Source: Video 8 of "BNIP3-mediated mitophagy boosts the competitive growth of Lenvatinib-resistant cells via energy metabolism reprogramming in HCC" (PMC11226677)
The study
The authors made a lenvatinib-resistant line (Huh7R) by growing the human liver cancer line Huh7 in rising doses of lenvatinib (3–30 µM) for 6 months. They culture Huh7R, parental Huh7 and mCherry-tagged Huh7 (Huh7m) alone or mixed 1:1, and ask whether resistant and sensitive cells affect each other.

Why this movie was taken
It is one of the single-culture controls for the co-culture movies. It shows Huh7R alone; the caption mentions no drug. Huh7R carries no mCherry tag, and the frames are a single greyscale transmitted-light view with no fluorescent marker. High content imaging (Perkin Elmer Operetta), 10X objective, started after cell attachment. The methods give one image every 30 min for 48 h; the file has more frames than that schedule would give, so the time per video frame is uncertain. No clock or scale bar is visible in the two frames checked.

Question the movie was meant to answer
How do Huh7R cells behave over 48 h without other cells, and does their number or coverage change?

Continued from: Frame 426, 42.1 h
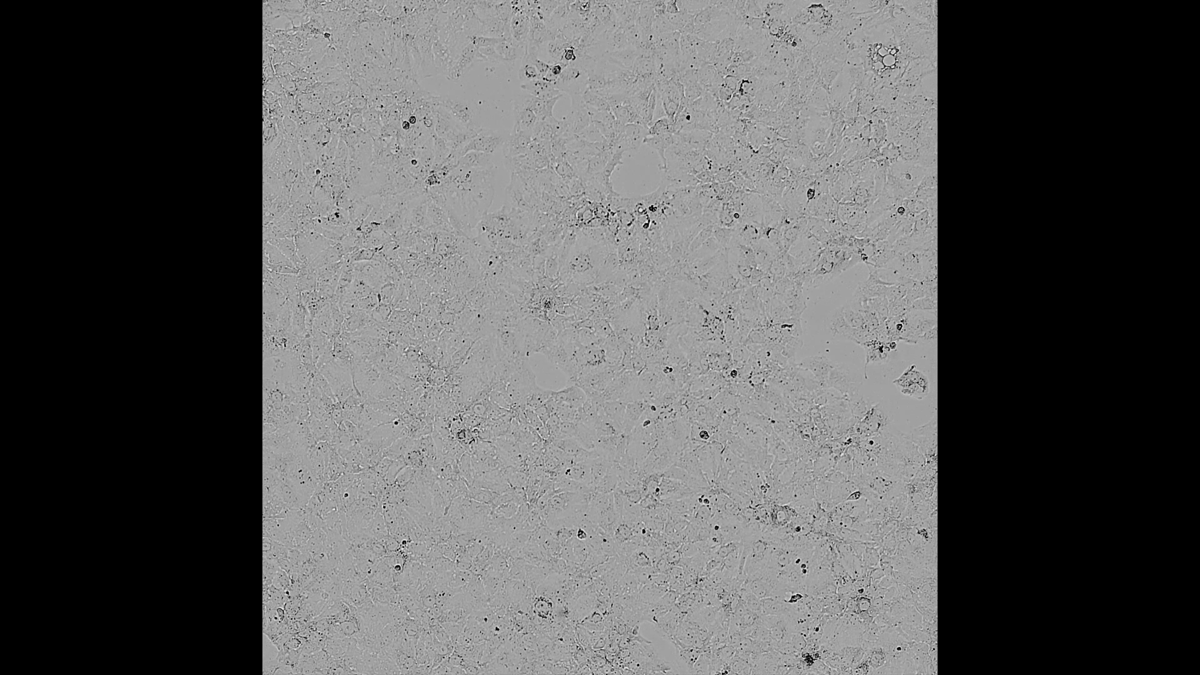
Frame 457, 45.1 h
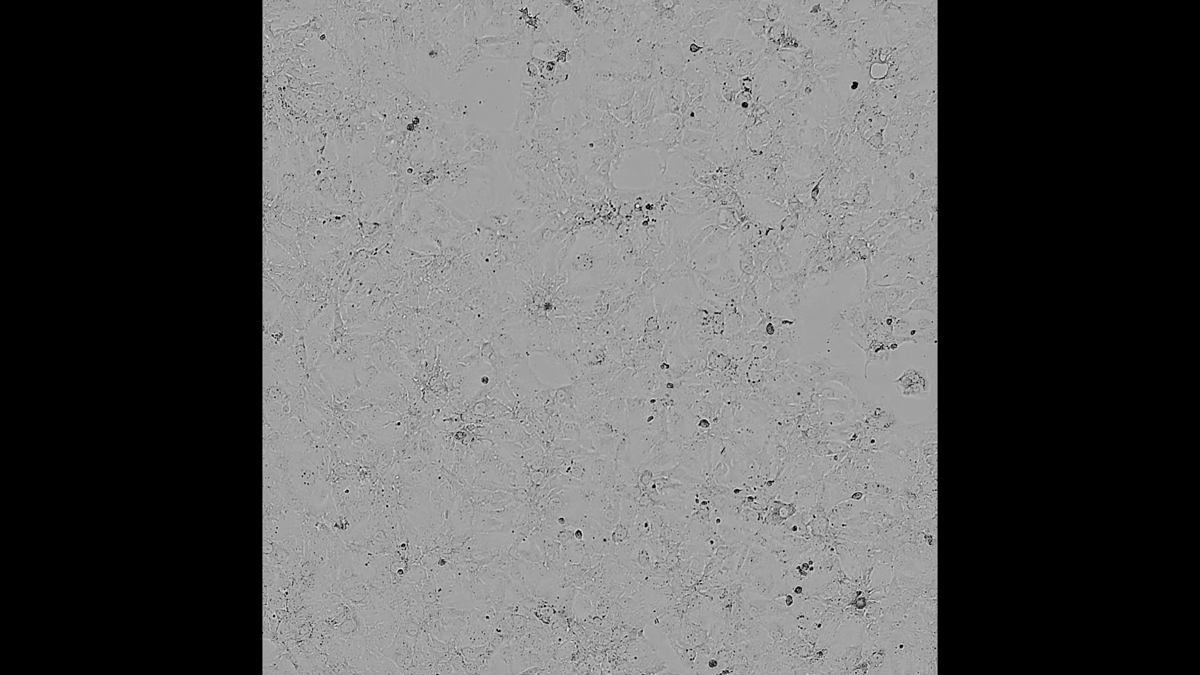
Huh7R cells are still contracting, some reversibly and some probably toward death, in a layer that holds its coverage. Near the lower-right edge, a flat cell with a clear centre draws in by 44.1 h and becomes a dark star with radiating processes, probably retraction fibres still held by adhesions. In the lower sheet, another cell makes a similar star at 44.1 h but flattens by the next exposure, so this shape alone does not predict death. The upper-right ball regrows processes at both ends, again without dividing, while the formerly tailed oval cell stays round.

Just above the lower-right star, dark bodies enlarge or gather by 43.1 h, and the uppermost breaks into a beaded cluster, consistent with apoptosis. The dark pair in the upper-left sheet stays compact and unspread, making daughters less likely. A smooth clearing appears in the upper-right sheet by 43.5 h, either a retraction gap or a very thin cell. The vacuole rosette returns to one large compartment, suggesting repeated fusion and partitioning.

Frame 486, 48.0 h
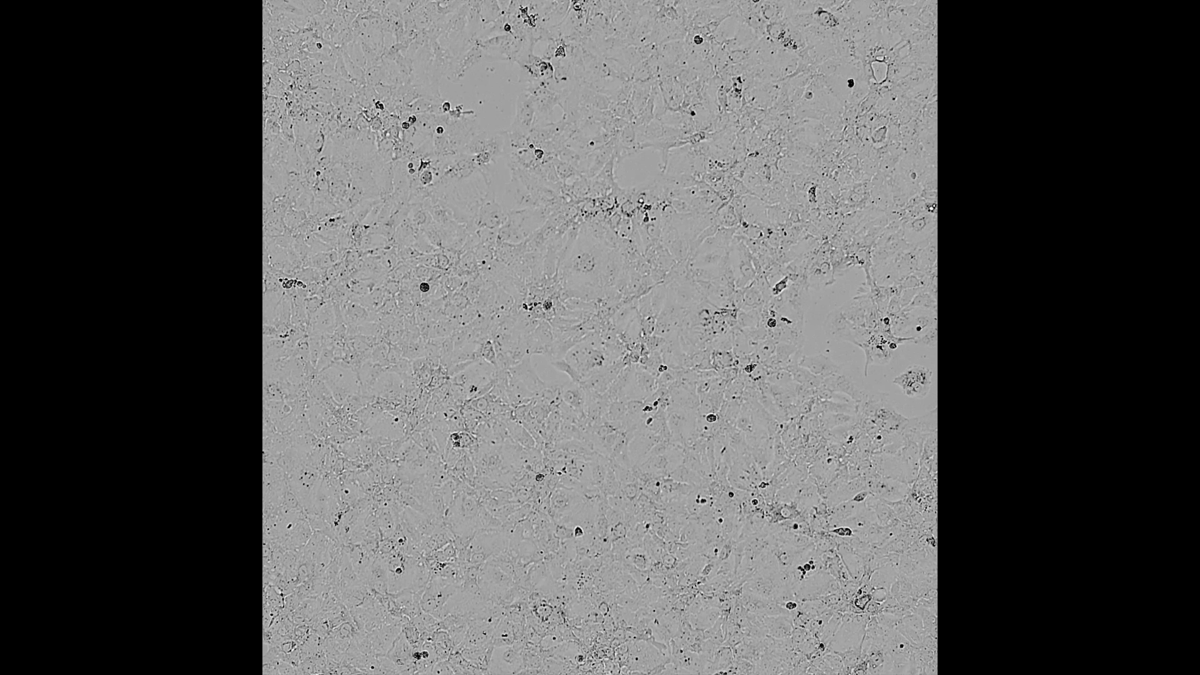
Huh7R cells end the movie as a nearly connected layer, but dark, compact bodies become markedly more common, from about 15 to nearly 30 in the field over the last three hours, while coverage holds. Contraction, death and loose fragments could all contribute; the movie cannot separate them. In the left sheet, the star-shaped cell develops a row of dark blebs by 46.1 h that persists, and a granular patch at the far left clumps from 47 h; both fit apoptosis. A nearby ball becomes two bodies by 46.1 h, which dwindle without visible daughters, so fragmentation is likelier than division. Another ball stays round and unsplit for about two hours and jitters in place, so it is perhaps a loose cell.

Around the upper-left gap, several of these dark bodies appear together, and a cell that had extended along the margin collapses into one with thin processes at 48 h, probably through actomyosin contraction. The lower-right star instead loosens and flattens, so its contraction was at least partly reversible. The vacuole's single compartment narrows.

Overall, coverage rises from somewhat under half to nearly full, with only about 4% of the field left as measurable gaps. Divisions were clearest early; later turnover still allowed slow gap closure, probably by spreading. The unrecorded jump prevents a growth-rate estimate.

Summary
Huh7R cells built a nearly continuous layer by spreading, crawling, joining neighbours and dividing, then kept closing its gaps despite local losses. Actin protrusion and integrin adhesion probably drove the spreading, and cadherins probably held the new contacts.

At 0 h, cells sat singly or in small islands covering somewhat under half of the substrate. By 6–11 h, they had flattened and merged into sheets and strands. Rounding, splitting into doublets and respreading marked likely divisions, clearest from 9.5 to 16 h. Open gaps shrank from about 44% of the field to 30% by 21.4 h. At 21.9 h they dropped to 16% in a single step. Sibling cultures show the same step, so recording probably paused, and later labels understate culture age.

After the step, gaps kept narrowing slowly, to about 6% by 35 h and 4% by 48 h. Some cells contracted reversibly, while others blebbed and fragmented, consistent with apoptosis. Compact dark bodies nearly doubled in the last three hours. I could follow few convincing divisions. Gaps at the upper left, upper centre and right persisted but shrank.

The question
The movie answers this partly. Huh7R cells alone remain adherent and motile and raise their coverage from somewhat under half to nearly full; the 0, 11 and 21.9 h frames show the early rise, and the 24.7, 35.1 and 48 h frames show slower gap closure, not a true plateau. Cell number is less certain. Early divisions show that cells were added, but thin margins and overlapping cells prevent a reliable final count, and spreading contributed to coverage. Late losses are visible too, so the net change in number after 25 h is unknown. The pause at 21.9 h leaves the overall rate unresolved, and this movie alone cannot show whether resistance or other cells alter the behaviour.

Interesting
1. Cells look broader and thinner late (compare 11 and 48 h), and gaps keep closing although few divisions are visible, so enlargement may add coverage as cells are lost. Confidence is moderate, because thin edges are hard to see. Nuclear and membrane labels would measure cell number and area; EdU, p21 and senescence-associated β-galactosidase would test for arrest or senescence.

2. Many cells contract into balls or stars, then respread without dividing, as the upper-right cell does between 31 and 45 h. Reversible actomyosin contraction is likely; interphase cells elsewhere round this way after partial loss of adhesion (PMC10165398). The trigger here is unknown. Confidence is fairly high for reversibility. A myosin reporter, ROCK inhibition and live caspase imaging would test the mechanism and separate recovery from death.

3. The upper-right rosette swells from about 24 to 28 h, then repeatedly gains and loses compartments and shrinks late. It could be fusing vacuoles, macropinosomes or a fluid-filled lumen between cells; confidence in its identity is low. Membrane, LAMP1 and ZO-1 labels, plus fluorescent dextran uptake, would distinguish these.

